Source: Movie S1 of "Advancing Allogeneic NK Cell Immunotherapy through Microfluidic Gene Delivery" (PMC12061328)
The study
The authors build a microfluidic device, the Y-hydroporator, meant to bring outside cargo such as mRNA or CRISPR/Cas9 complexes into human primary natural killer (NK) cells using fluid flow. Cells and cargo enter through a core inlet and cell-free fluid through two sheath inlets; the cells then reach a Y-shaped junction with a stagnation point.

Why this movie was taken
It is part of the basic description of how the device works. After a title card, it shows a single high-speed microscopy view, in greyscale without fluorescent markers, of the region near the stagnation point in a channel with a 200° junction angle. Dark lines are the channel outlines. The printed label gives a Reynolds number (Re) of 302 and 580,000 frames per second, so recorded frames are about 1.7 µs apart and playback is greatly slowed. There is no clock or scale bar. The text links the movie to NK cells, but the frames do not name the cell type.

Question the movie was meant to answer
What happens to a cell's position and shape, if anything, as it passes through the junction?

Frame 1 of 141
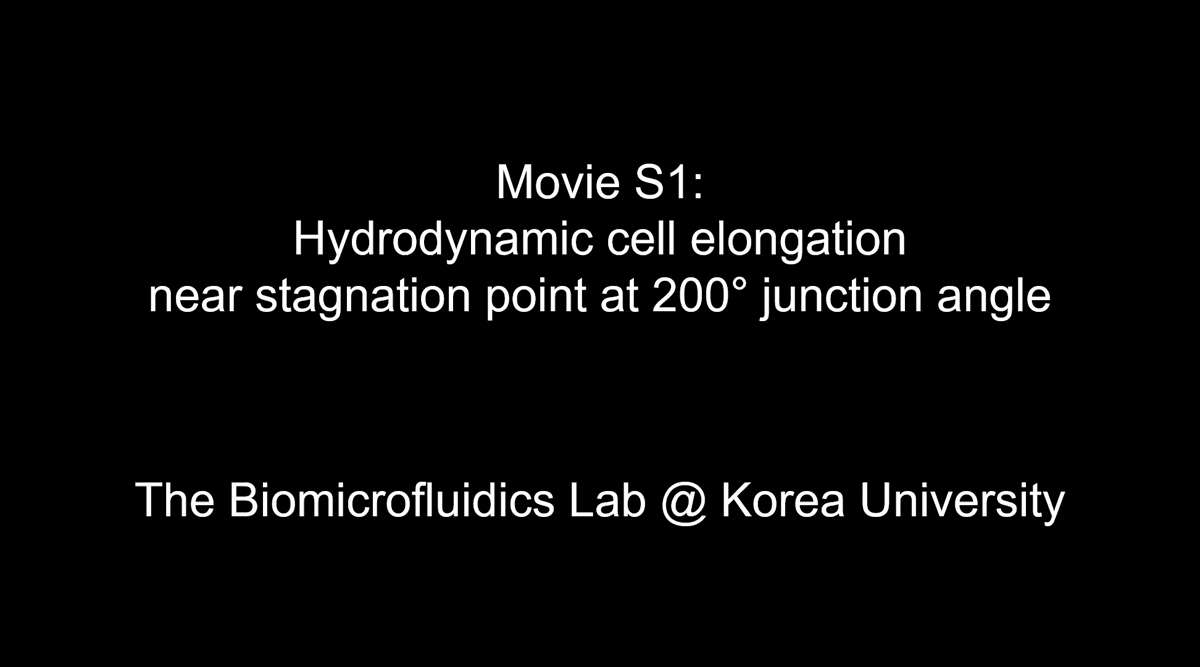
The system is a suspended cell, probably a human primary NK cell given the paper, about to be deformed by fluid. From other work, a resting lymphocyte is a small, nearly round cell: a plasma membrane folded into microvilli lies over a thin actomyosin cortex, and a large, stiffer nucleus fills much of the interior. The folds provide spare membrane that can unfold when the cell changes shape, whereas the bilayer itself tolerates only a few percent of area stretch before it ruptures. At the junction, incoming flow slows to a stagnation point and splits into the outlets, so a cell there should be compressed along its approach and pulled out along the exits. Over microseconds, the cell can respond only passively, since cortex remodelling and calcium-triggered membrane resealing take far longer. If the strain opens transient pores, mRNA or Cas9 complexes could enter before they reseal.

The movie tests the first step, how far the cell deforms and where. It carries no marker for pores or cargo, so it cannot show delivery directly. For now the cell's state is unknown: this frame is only a title card, whose "hydrodynamic cell elongation" announces the authors' conclusion, and the undeformed shape has yet to be seen.

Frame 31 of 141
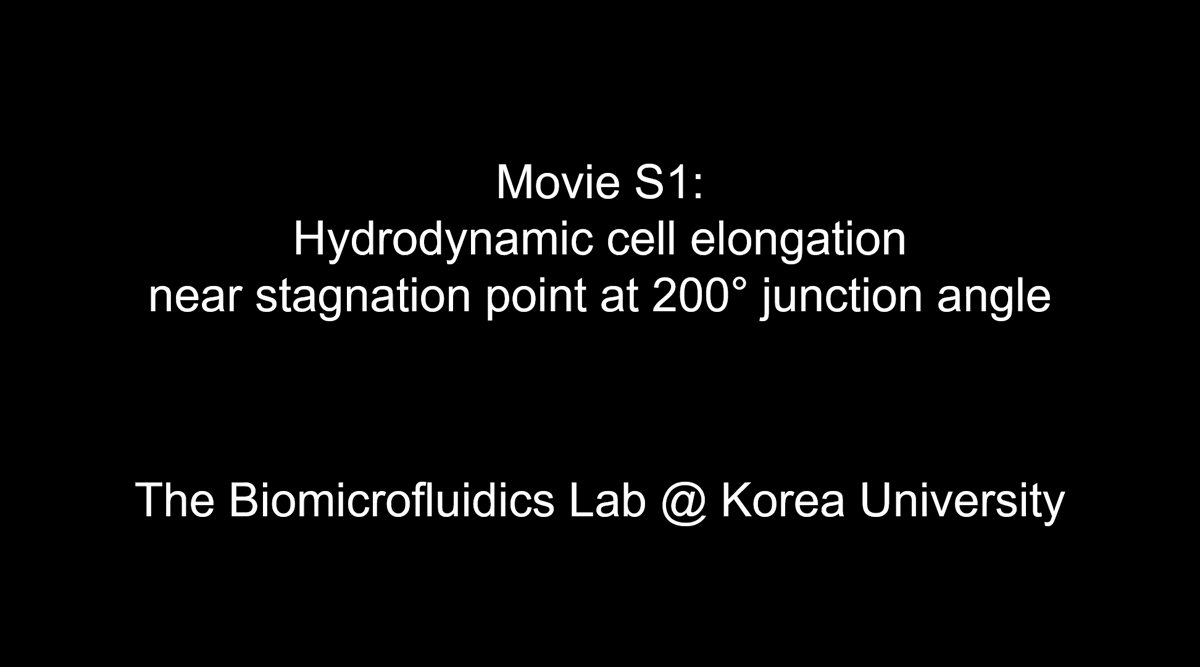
The cell is still unobserved: the title card has not changed, so these 30 frames say nothing about its shape, its path or how it responds to flow. They should not be counted as time in the cell's life either, because the 1.7 µs spacing applies only to the recorded microscopy.

When the recording begins, the cell's outline upstream of the junction is the reference to look for, since any elongation can only be judged against it. If the cell then stretches along the outlets as it nears the stagnation point, extensional flow is the likely cause; if it is already elongated upstream, shear in the inlet channel or a cell that was never round would explain it as well. A return toward round afterwards would suggest that the cortex and nucleus store elastic energy, whereas a lasting stretch would point to viscous or irreversible deformation, or to continued loading by the outlet flow.

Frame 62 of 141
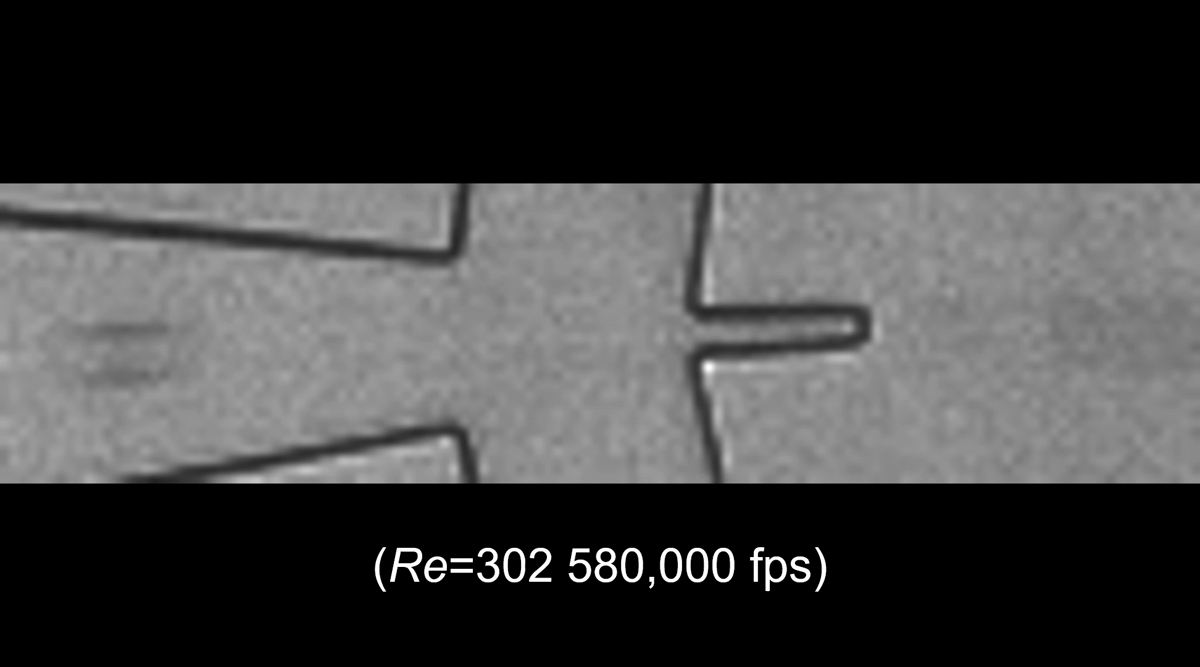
A cell, probably the NK cell, is now being carried down the tapering inlet toward the junction, still well upstream of the mouth and close to the channel midline. That position suits sheath flow, which would centre cells so that they meet the stagnation point rather than slip past it. The wall opposite the inlet holds a narrow dead-end recess, and the inlet stream must turn in front of it into the two side branches.

The cell appears as two faint streaks parallel to the flow, with no clear front or rear edge. Its sides, and so its width, about a third of the inlet mouth, are readable, but its length is not: at the likely speed of metres per second, motion during the exposure would smear it along its path. True stretching by the accelerating, narrowing flow could add to this. The width is therefore the safer reference; junction loading has not begun.

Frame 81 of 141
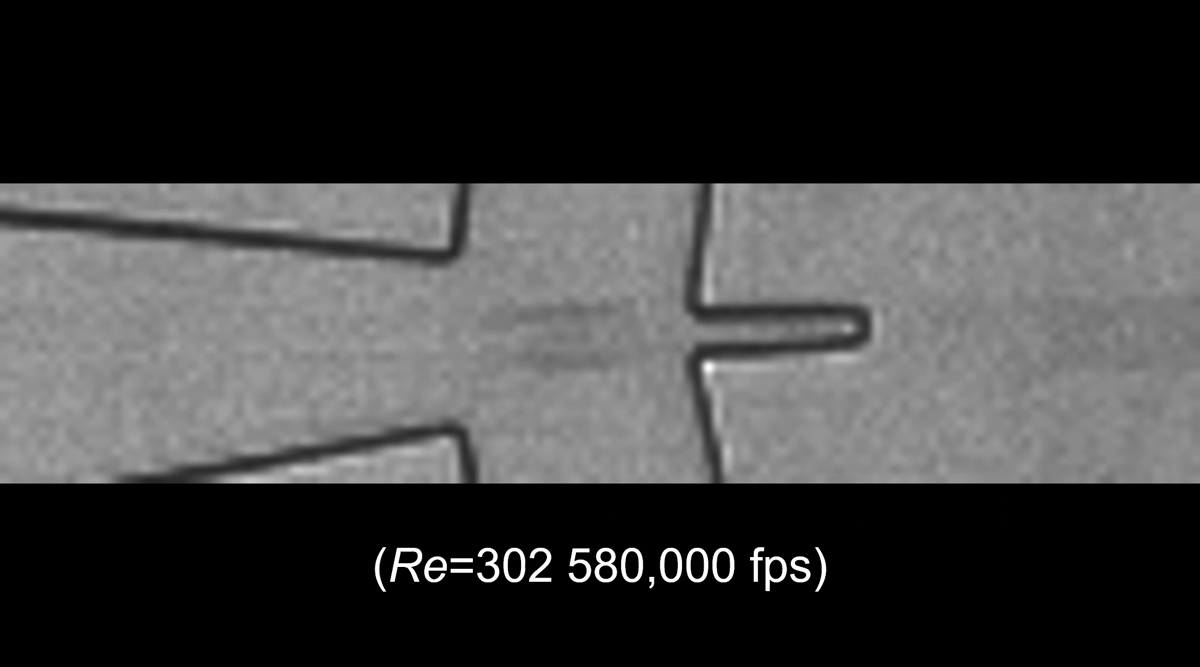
The cell has been swept out of the inlet and into the open junction, where the oncoming stream should begin to brake and squeeze it, yet it shows no sign of slowing and hardly any sideways spreading. It passes the mouth and now sits in front of the recess, nearly on its axis, so it is aimed at the probable stagnation region rather than peeling into either branch. Its side edges are at most about 15% further apart than upstream, which is close to the limit of reading blurred edges.

The display holds each recorded image for about six frames, so only three recording steps, about 5 µs if none were skipped, separate this image from the first. Over those steps the advance grows from roughly 1.9 to 2.4 cell widths per step, as expected where the tapering inlet speeds the flow. The streaks tend to lengthen along the direction of travel as the cell speeds up, which suits motion blur, though a little stretching in the taper is not excluded. Compression at the stagnation point should instead shorten the cell along its path and widen it toward the branches. The cell has probably not yet felt peak strain, or has had too little time to yield: its viscous interior, cortex and nucleus resist rapid deformation.

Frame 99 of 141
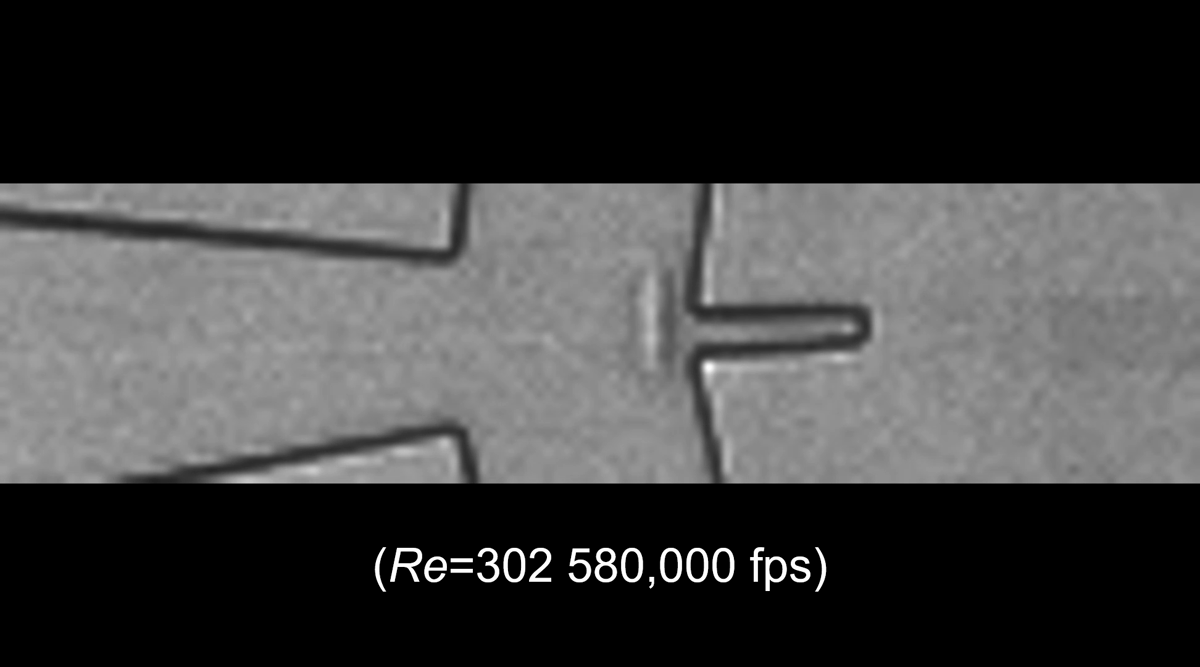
The cell is brought to a near stop at the recess mouth, then pulled out along the two branches, the first clear deformation here. It reaches the recess corners in sharp outline and still roundish, so the earlier streaks were mostly motion blur, but it is already about 20 to 40% wider across its path than upstream. It next backs off toward the inlet as an oval lying across its approach, then returns toward the wall as a narrower rod of similar length, about 1.5 times its original diameter or slightly more. From first contact to rod takes two recording steps, about 3.4 µs if none were skipped.

Because the cell goes on lengthening after it leaves the wall, extensional flow is the likelier cause than wall impact, though contact at the corners may have started the widening. The retreat could be a rebound or recirculating fluid at the recess; in a related T-junction device a microcavity was added to create recirculating flow, and cells there were both struck by the wall and sheared by vortices (PMC8336510). Stretching within microseconds must be passive: cortex and nucleus yield while membrane folds probably flatten to supply area. If that reserve runs short, the bilayer could open pores, which this movie cannot show.

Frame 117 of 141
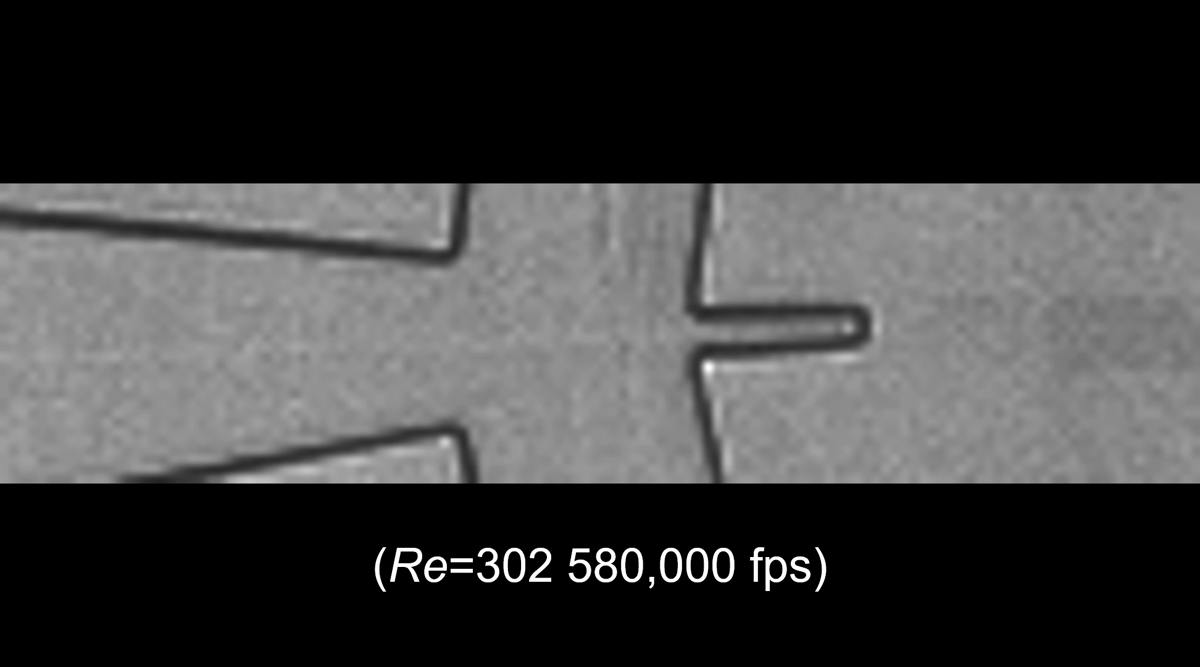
The cell is stretched further, then loses its balance at the stagnation point and is swept out into one branch. It first backs off the wall again and bends into a shallow arc bulging toward the inlet, with its leading end drawn out into that branch as a thin tip. It now spans about 1.2 to 1.5 times the earlier rod length, part of which may be blur from renewed motion. The arc suggests that the cell yields unevenly along its length, its ends drawn along the forward-tilted branches while fluid near the recess probably holds back its middle.

The cell then swings close to the recess-side wall, already partly out of view while its trailing end still reaches the recess mouth, and swings away again. Reversing at each recording step, with little loss of amplitude, fits fluid circulating about the outlet axis better than one elastic rebound; even simulated rigid particles oscillate this way in a cross-slot vortex (PMC10372015). Motion faster than the camera could be misread here.

A stagnation point traps a cell only weakly: any offset along the outlets grows, so exit into one side is expected. The cell fades into streaks, so its final length and any recovery are unreadable. No fragment clearly enters the opposite branch, so there is no sign of tearing. Folded membrane probably supplied much of the added surface; whether pores opened remains unseen.

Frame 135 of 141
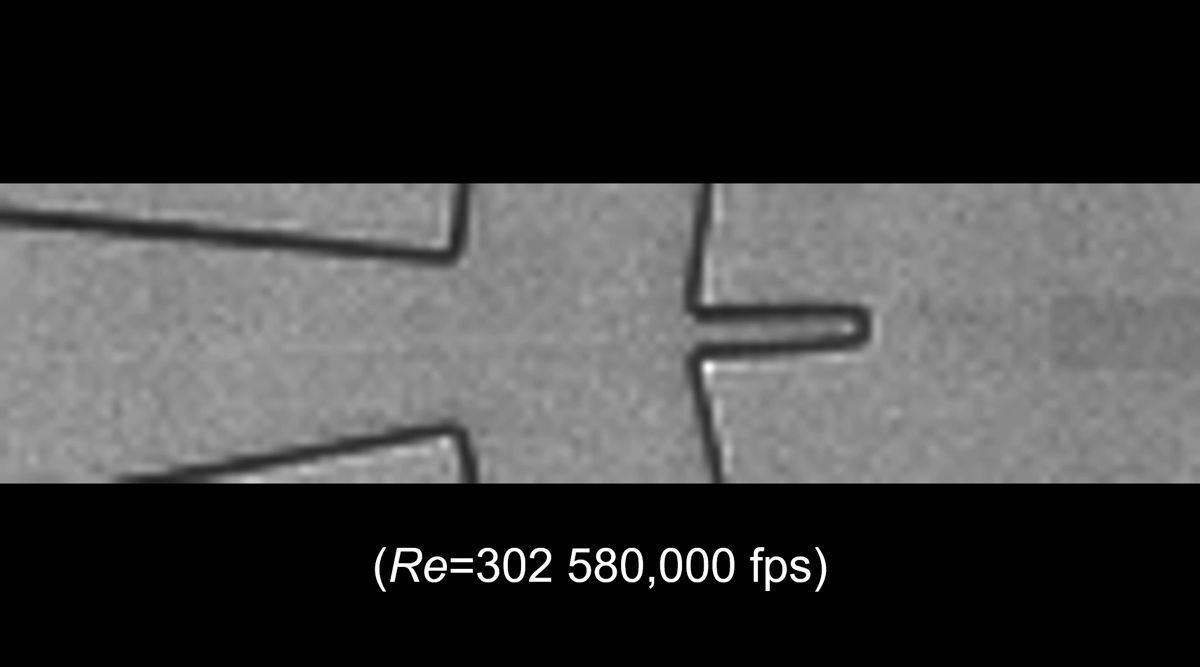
The cell finishes leaving through the branch it had entered, and the junction is then empty. A faint streak along that branch, lying slightly nearer the recess-side wall than before, is probably the trailing part of the stretched cell, still swinging as it goes, though blur prevents a length measurement. At most a fainter trace follows it, and nothing recognisable remains at the stagnation region or in the opposite branch, so the cell appears to have cleared the junction whole, although small fragments or leaked cytoplasm would be invisible at this contrast.

Its recovery happens out of view, so this movie cannot separate elastic recoil from lasting deformation. In other work, resting T cells took one to two minutes to round up after slow aspiration into a micropipette (PMC10225623), a very different loading. Pores opened by fluid stretching in Jurkat cells stayed open for far longer than this passage of about 20 µs, but unequally: some 4 kDa dextran still entered after 20 seconds, while 2000 kDa dextran was excluded by five (PMC10762167). If pores form here, large cargo such as mRNA probably has only seconds to enter. The evidence here is one cell's braking, elongation and exit; poration, delivery and survival need separate assays.

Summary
The device uses fluid forces to deform a suspended cell, probably an NK cell, faster than it can actively respond. After a title card, the cell travels down the tapering inlet near the midline (frame 62) and speeds up into the open junction with at most slight widening (frame 81). Between frames 81 and 99 it nearly stops at the recess corners, roundish but already 20 to 40% wider than upstream, backs off as a transverse oval, then returns as a rod about 1.5 times its original diameter or slightly more. By frame 117 it has retreated, bent into an arc 1.2 to 1.5 times the rod length, swung to the wall and away again, and largely left through one branch; by frame 135 the junction is empty. Playback holds each recorded image for about six frames, so frames 62–117 span nine recording steps, about 16 µs if none were skipped. Cortex, nucleus and cytoplasm therefore probably yield passively, while membrane folds supply surface. Poration, cargo entry and recovery are not shown.

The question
The movie answers partly. For position, the cell moves along the midline, nearly stops at the recess mouth, swings back and forth, then exits into one branch (frames 62–135). For shape, it changes from roundish to elongated across its approach, along the outlets. The best evidence is the slow phase between frames 87 and 99, when blur is least. The streaks at frames 62, 81 and 117 are unreliable for length, so peak stretch is uncertain. Extensional flow is the likelier cause, but contact with the recess corners may contribute. The companion movie at 220° and the same Reynolds number helps: its cell also meets the recess mouth and backs off, yet stays more compact and leaves sooner, so wall contact alone probably does not produce the long rod and arc. Its card claims no elongation, though that cell too becomes a mild oval. Each movie follows only one unlabelled cell, and recovery occurs out of view.

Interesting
First, the cell backs off the recess wall three times, reversing at almost every recording step with little loss of amplitude until it leaves. This favours recirculating flow over a single elastic rebound, so loading may be repeated; rigid spheres in a simulated cross-slot vortex also oscillate (PMC10372015). The swings are fairly certain, their cause is not, and motion faster than the camera could be misread. Tracer beads, stiff and soft particles, and cells with disrupted actin would help separate these.

Second, the stretched cell bends into an arc. Uneven flow could do this, or a stiff nucleus could resist while the softer cytoplasm yields. I am moderately sure of the bend and unsure of the cause. Imaging labelled nuclei, with enucleated cells as a comparison, would test it.

Third, the cell leaves through one branch with no visible fragment in the other. It probably stays whole, but small losses would be missed. Slight offsets may also make strain and dwell time vary between cells. Tracking many cells' offsets and stretch at both junction angles, then measuring dye uptake, released cytoplasm and survival in matched runs, would test both ideas.

